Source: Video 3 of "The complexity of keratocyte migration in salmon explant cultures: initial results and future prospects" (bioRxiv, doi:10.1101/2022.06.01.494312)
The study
The authors place scales from freshly killed farmed Atlantic salmon on glass-bottom dishes and film the skin epithelial cells (mainly keratocytes) that come off them, both as sheets and as individual cells.

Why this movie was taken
It belongs to the close-up series, filmed near a scale edge to follow single cells and their neighbours. Cells are untreated and unlabelled, in saline with antibiotics, at room temperature. Single grey panel, differential interference contrast (DIC), so there are no fluorescent markers. Focus was set to show the thin lamellipodia on the glass; the paper calls the long thin strands membrane tubes. Close-up series were acquired every 5 s; here 16 frames run from 0 to 750 s by the printed clock, about 50 s apart if evenly spaced. A scale bar is drawn but its length is not given.

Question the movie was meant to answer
How do individual keratocytes move over several minutes, and how does this relate to the cells around them?

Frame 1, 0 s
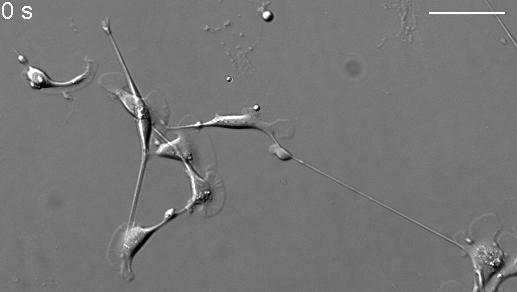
These are epidermal keratocytes that have left a salmon scale and now crawl as single cells on glass while still strung to one another. In keratocytes generally, a branched actin network polymerises at the front and pushes out a thin, fan-shaped lamellipodium. Adhesions grip the glass, and myosin II contraction at the rear and sides pulls the thick, nucleus-bearing body forward. A free keratocyte can glide with a steady shape, so the movie asks what happens when neighbours hold on.

Here, few cells have the classic half-moon form. In the main cluster, four or so cell bodies are linked in a loose ring, and their thin lamellipodia spread mostly outward, away from the ring's centre. Their bodies are drawn into spindles and triangles, as expected if each front pulls against its neighbours. A spindle-shaped cell bridges the cluster and a very long membrane tube leading to a granular cell far away. The straightness of that tube suggests tension, and it is probably a tether drawn out as once-touching cells separated. A small swelling along it could be a cell fragment or pooled cytoplasm. One cell nearby appears unattached, with a long curved extension ending in a thin lamella. One frame cannot show who is moving; the outward-facing fronts predict a tug-of-war.

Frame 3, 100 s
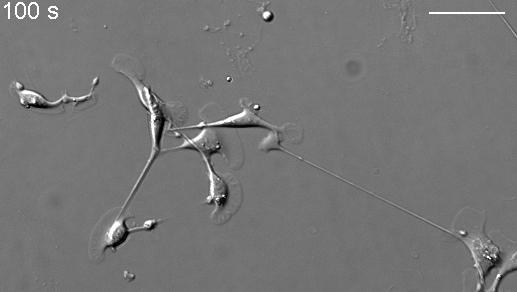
The tug-of-war predicted earlier has broken the ring. Two cells with opposing fronts stretched their shared strand until it looked thin and beaded at 50 s, and by 100 s it had parted. The lower cell keeps a beaded stub, and its body has become compact and moved outward behind its lamellipodium. Its former partner now has a more crescent-shaped front, though it still trails a tether to the cluster. Probably traction from both fronts exceeded what the strand could bear, and myosin contraction and membrane tension drew in the released ends.

Other anchors also failed: the cluster's long upper process shortened, rounding at its tip, and was taken up, consistent with lost adhesion and recoil. The lower cell's foot disappeared too, and small rounded pieces now lie where its tip had gripped the glass, so that tip probably tore off rather than being fully withdrawn. The strand joining that cell to the cluster held, swinging as both its ends moved.

The swelling on the long tube has flattened into a small fan and shifted away from the far cell, so it may be a crawling fragment rather than passive cytoplasm.

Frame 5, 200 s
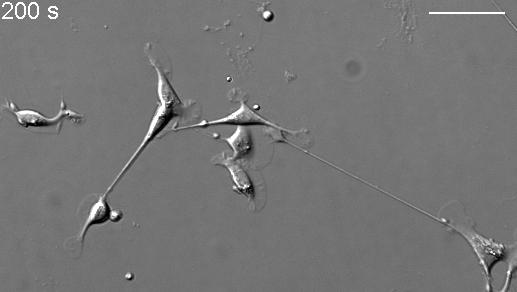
Two cells have now broken away from the left-hand pair, so the ring no longer exists. The granular cell beneath the bridging spindle lost its tether by 150 s and shed or kept only a small bead at that end. It moved farthest, following its lamellipodium away from the pair. The formerly crescent-shaped cell also freed its tail by 150 s; by 200 s it had mostly drawn it in and spread a thin lamella at that old rear. The two now lie side by side, so losing the tether may have let protrusion restart there, blurring its polarity.

The strand to the lower cell still holds at roughly constant length. That cell absorbed its beaded stub into a round bleb-like knob, and its broad front narrowed to a foot in line with the strand. The left-hand pair swung into the same line, as expected if tension now acts mainly along one axis.

The long tube shortened as the far cell's process advanced toward the cluster while its body, anchored elsewhere, barely moved. The unattached cell drifted broadside, toward its thin lamella, retracting its extension.

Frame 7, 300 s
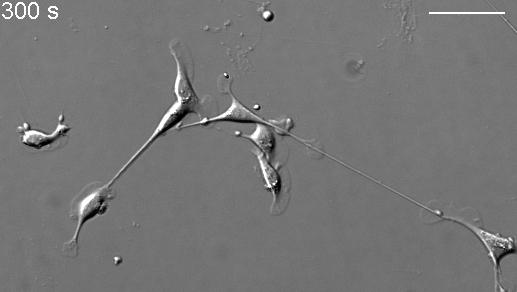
Cells without tethers are now travelling as compact units, while tethered ones are mostly steered and stretched. The two freed cells moved side by side away from the left-hand pair. The lower one lost the thin lamella at its old rear, so its blurred polarity looks resolved in favour of the outer front. The bead travelled with the upper cell on a short stalk, so it was kept rather than shed. The unattached cell advanced broadside behind its lamella while its two ends shortened into beaded tips, probably as myosin pulled in weakly attached sides.

The left-hand pair advanced toward the bridging spindle behind an inward-facing lamella, while the spindle extended a stalked fan outward. The swelling at the tube's near end rounded up from a flat fan into a knobbly mass as the upper freed cell slid beneath it, which weakens the idea of a persistently crawling fragment. The strand to the lower cell still holds; that cell's knob shrank to a lump against its body as it spread a lamella alongside, so it is no longer reduced to a foot. At the long tube's far end, a small fan crept toward the cluster as its cell body shifted the opposite way, stretching the process between them.

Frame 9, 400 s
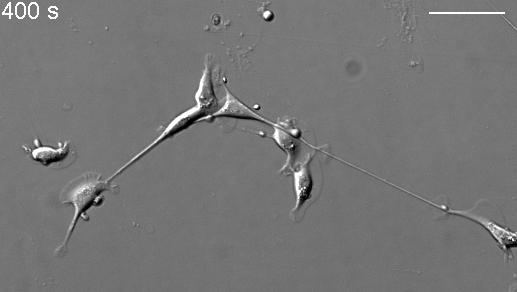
The left-hand pair has closed the gap to the bridging spindle, whose body barely moved, so the pair is the main traveller. Its inward lamella probably supplied the traction. As contact formed, the spindle's upper fan, on the side facing the pair, vanished and left a bead-tipped stalk, as contact inhibition of protrusion would predict. Its outward fan along the tube also shrank to a tuft, but that lies far from the contact, so lost adhesion is likelier there. The strand to the lower cell lengthened slightly. That cell flattened as its lamella broadened sideways, while its foot thinned. A new knob beside the foot is probably not a bleb: the rounded remnant that had been loose on the glass nearby is no longer there, so it seems to have drifted onto the cell.

The freed cells moved faster than the lower cell, the leading one farthest. The upper one now lies beneath the long tube, trailing its bead and faint retraction fibres, so losing a tether has not kept it from contacting its neighbours.

The far cell's second process pulled in between 350 and 400 s, and its body swung into line with the tube. It did not recoil toward the cluster, so other adhesions probably hold it. The unattached cell kept advancing and compacting.

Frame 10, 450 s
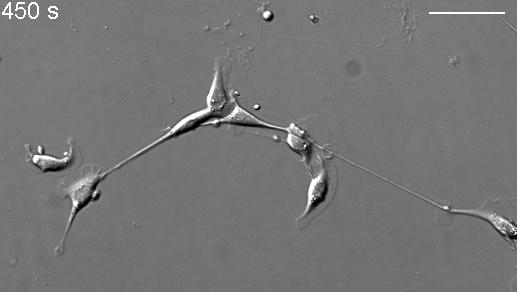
The cluster now moves as a chain, and its long tube has become bent where a freed cell lies beneath it. The left-hand pair kept advancing, but the bridging spindle, which hardly moved before, shifted ahead of it as its bead-tipped upper process shortened. Probably a weakened anchor let the pair push it or traction pull it along. The tube's near segment swung with the spindle while its far stretch barely moved, leaving a kink at the upper freed cell. That suggests the cell now grips or pins the tube. The round swelling there became irregular knobs, and the cell's faint lamella reaches past the tube.

The two freed cells still advance, the lower one behind a broad lamella, while thin material between them stretches and the bead follows on its stalk.

The strand to the lower-left cell lengthened as the pair moved away; that cell's foot stayed put. The knob beside the foot has gone after a single frame, as expected of a loosely attached particle, while the older lump left from its torn strand persists. The unattached cell moved on, trailing longer horns at both sides, so its compaction has paused.

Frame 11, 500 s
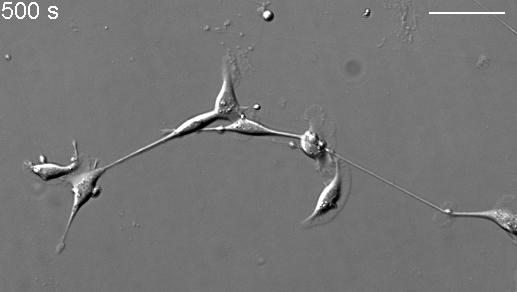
The upper freed cell now drags the tube along with it, which supports the idea that it grips the strand. The kink moved outward with its body, and the segment back to the spindle lengthened. The cell has rounded up among the tube's knobs, probably contracting against that load, while a small stalked fan reaches out on its upper side. The lower freed cell advanced sideways behind a crescent lamella, its trailing material stretched into a thin process toward its partner.

The spindle has almost fully absorbed its bead-tipped upper process, leaving the bead against its body. It and the pair continued outward, the pair's upper cell extending a short process to a round particle.

The unattached cell has now apparently reached the lower-left cell. That cell's lamella shrank on the facing side, leaving fine spikes, as contact inhibition would predict, although tension from the still-intact strand could also contribute. The far cell's process straightened, suggesting it too is pulled taut.

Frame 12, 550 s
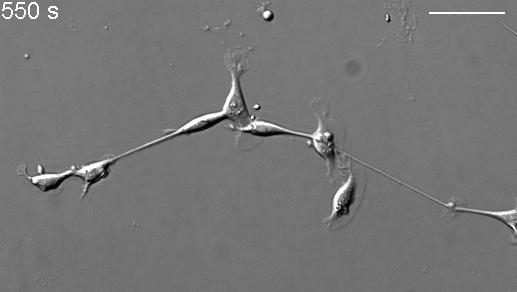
Losing an anchor has let the strand pull the lower-left cell into line with the chain. Its long foot, steady for several frames, is gone, and its body has shifted toward the pair and narrowed along the strand. The strand's thin stretch shortened by about a fifth in the same 50 s, so the cell was probably towed by a contracting or recoiling strand once its adhesions failed, with myosin helping draw in the foot. This favours tension as a contributor to its earlier lamella loss. The once-unattached cell now joins it through a thin beaded bridge, perhaps a new adhesion stretched as they separated; it still drifts broadside while its body shifts slightly away from its new partner, and a small fan persists at its outer end.

The spindle moved farther than the pair, pulling in its trailing process, and a thin shard beside the strand is probably the tip of that process left behind. A fresh lamella spreads where the spindle's near end meets the pair's upper cell; it lies in line with that upper cell and may belong to it. The upper freed cell stretches across the tube between an enlarged stalked fan and a longer opposite process, while its lower neighbour keeps advancing sideways, rounding its tail. The far tube segment shortened modestly as its kinked end moved outward.

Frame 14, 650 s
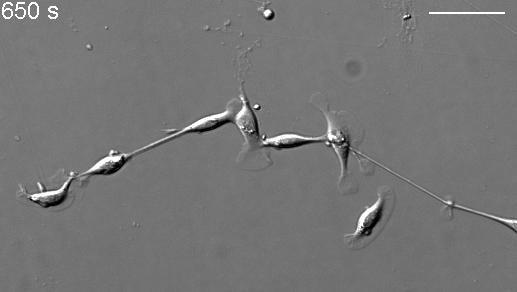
The middle of the chain is now moving under its own traction. The pair's upper cell pulled its upper process free of a speckled deposit already on the glass, whose grains are now gathered into a narrower strip, as if the foot had gripped and dragged them. Its body followed a lamella widening at the opposite end, which is clearly continuous with this cell. A second lamella spread where its partner meets it, although the partner barely advanced. The spindle, lacking an obvious front, shifted outward, probably pulled by the upper freed cell.

That cell keeps its upper fan almost fixed while its opposite process lengthens into another fan and a lamella broadens on its outer side. Competing fronts probably stretch it across the tube, whose far segment shortened as the kink moved outward.

The lower freed cell has separated completely and travels fastest, behind a broad crescent lamella.

The lower-left cell lost its remaining short foot and moved toward the pair as the strand shortened modestly, supporting towing. The beaded bridge behind it lengthened while its neighbour swung away.

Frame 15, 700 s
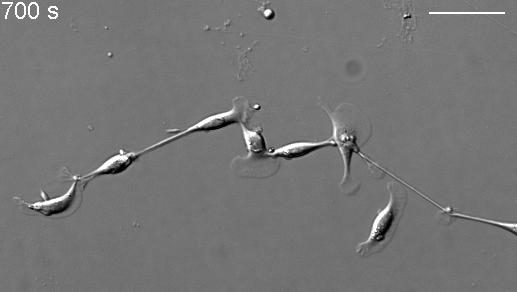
The pair's upper cell has lost its rear anchor and surged forward, making it the fastest body in this interval. Its upper process is gone, leaving only a ragged clump against the body, while its opposite lamella has spread into a broad fan. Rear release probably let stored tension and myosin contraction add to traction. The spindle's near end and bead were carried along with it, so the spindle is probably now towed from both ends. The pair's other cell spread its lamella into the vacated ground and advanced modestly, their contact thinning to a narrow link.

In the upper freed cell, the outer lamella is winning the contest between fronts: it expanded greatly, while the upper fan shrank to a thin tip and the lower process held. At the tube's far end, the bead where it joins the far cell's process moved sideways toward its own small fan, sharpening the bend there. That fan may be pulling on the junction, but it is still joined to the far cell, so it is not evidence for a free fragment.

The lower freed cell kept gliding broadside, its ends drawn into horns. At the other end, the strand still towed the lower-left cell at nearly constant length.

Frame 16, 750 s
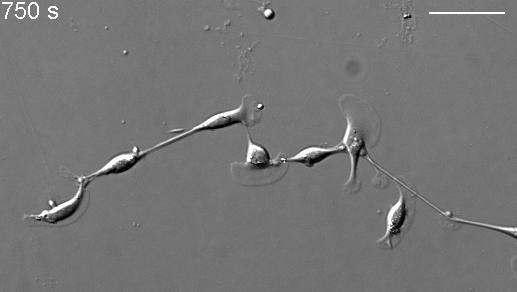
The upper freed cell's front contest is nearly settled: its outer lamella has spread into one broad front and absorbed the upper tip, and the body has followed outward. Only the opposite process remains in place, now apparently trailing. The tube's kink moved with the cell. The faint fan beside the tube travelled outward too and has rounded up, but a thin stalk still joins it near the kink, so it is a tethered patch of lamella rather than a free crawling fragment.

The towed spindle kept pace, but its near end is drawn to a thin, beaded junction. The pair's upper cell advances across that axis behind its broadening lamella, its link to its partner stretched to a thread. Divergent traction is probably straining both contacts, yet neither has clearly parted.

The lower freed cell glided on, and its leading side now meets or nearly meets the tube, while its opposite end splits into probable retraction fibres. The partner's lamella advanced, with both lower-left cells following at nearly constant strand length; the hindmost drew in its outer end. After 750 s, tethers still steer cells with active fronts rather than simply stopping them.

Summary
Salmon keratocytes crawl by pushing out thin lamellipodia, gripping the glass and pulling up their bodies, presumably through the actin and myosin mechanism known from other fish keratocytes. Here, membrane tubes and contacts let neighbours pull on one another. At 0 s, outward-facing fronts stretched a loose ring of cells. One strand parted by 100 s, and two cells broke away from the left-hand pair by 150 s. They moved off together, and the pair closed on the bridging spindle by about 400 s. From 450 s, the upper freed cell gripped the long tube, bent it and drew it along. By 550 s the lower-left cell had lost its long foot and was towed behind the pair as their strand shortened. The once-unattached cell joined it through a beaded bridge. The lower freed cell separated completely by 650 s and glided broadside. By 700 s, rear release accompanied a surge in the pair's upper cell. By 750 s, the upper freed cell's competing fronts had nearly resolved into one.

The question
The movie answers partly. Cells move by broadening a front, thinning and releasing the rear, and then shifting the body, often with changes of shape and direction. Neighbours can stretch, redirect or tow them. Between 0 and 750 s, the two freed cells moved roughly 2.5 scale-bar lengths, against about two for the pair's upper cell and about one for the lower-left cell and the spindle. Being tethered does not always mean being slow, however: the pair's upper cell surged at 700 s. In keratocyte sheets, too, leaders followed by poorly adhering cells were not significantly slower (PMC8918985). The clearest evidence is 100–200 s (release), 450–550 s (gripping and towing) and 650–750 s (free gliding beside tethered motion). Forces were not measured, few cells are shown, and the 50 s sampling hides brief events. Tension as the cause remains inferred.

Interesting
1. Small patches of lamella live on the long tube. The near-end swelling flattened into a fan and shifted by 100–150 s, then rounded into knobs by 300–350 s as a cell passed beneath it. A second fan travelled beside the tube on a thin stalk from about 550 to 750 s. Drug-made keratocyte fragments can crawl without a nucleus (PMC5206284), so these patches might pull on the tube, but they stay attached. Confidence is high for the shape changes and low for independent crawling. DNA and live actin labels would test it, as would cutting the tube on both sides.

2. The thin part of the strand to the lower-left cell began about 0.9 scale-bar lengths long, was about a tenth longer at 300–500 s, shortened by about a fifth as the cell's foot let go at 550 s, and ended about a fifth below its starting length. It may be a load-bearing process that recoils or contracts; tubes between salmon keratocytes are reported to be actin-based (PMC13247071), though this strand may be a different structure. Confidence is fairly high for the length, given its tapered ends, and moderate for the load. Laser cutting would show recoil, and staining would show its contents.

3. The upper freed cell extended opposing fans at 550–650 s, then one outer front absorbed the upper tip by 750 s, leaving a trailing process. Membrane tension, which limits actin growth away from the front in keratocyte models (PMC3086868), or myosin may select the winning front. Confidence is high for the sequence and low for the mechanism. Mild myosin inhibition and membrane-tension probes would test it.

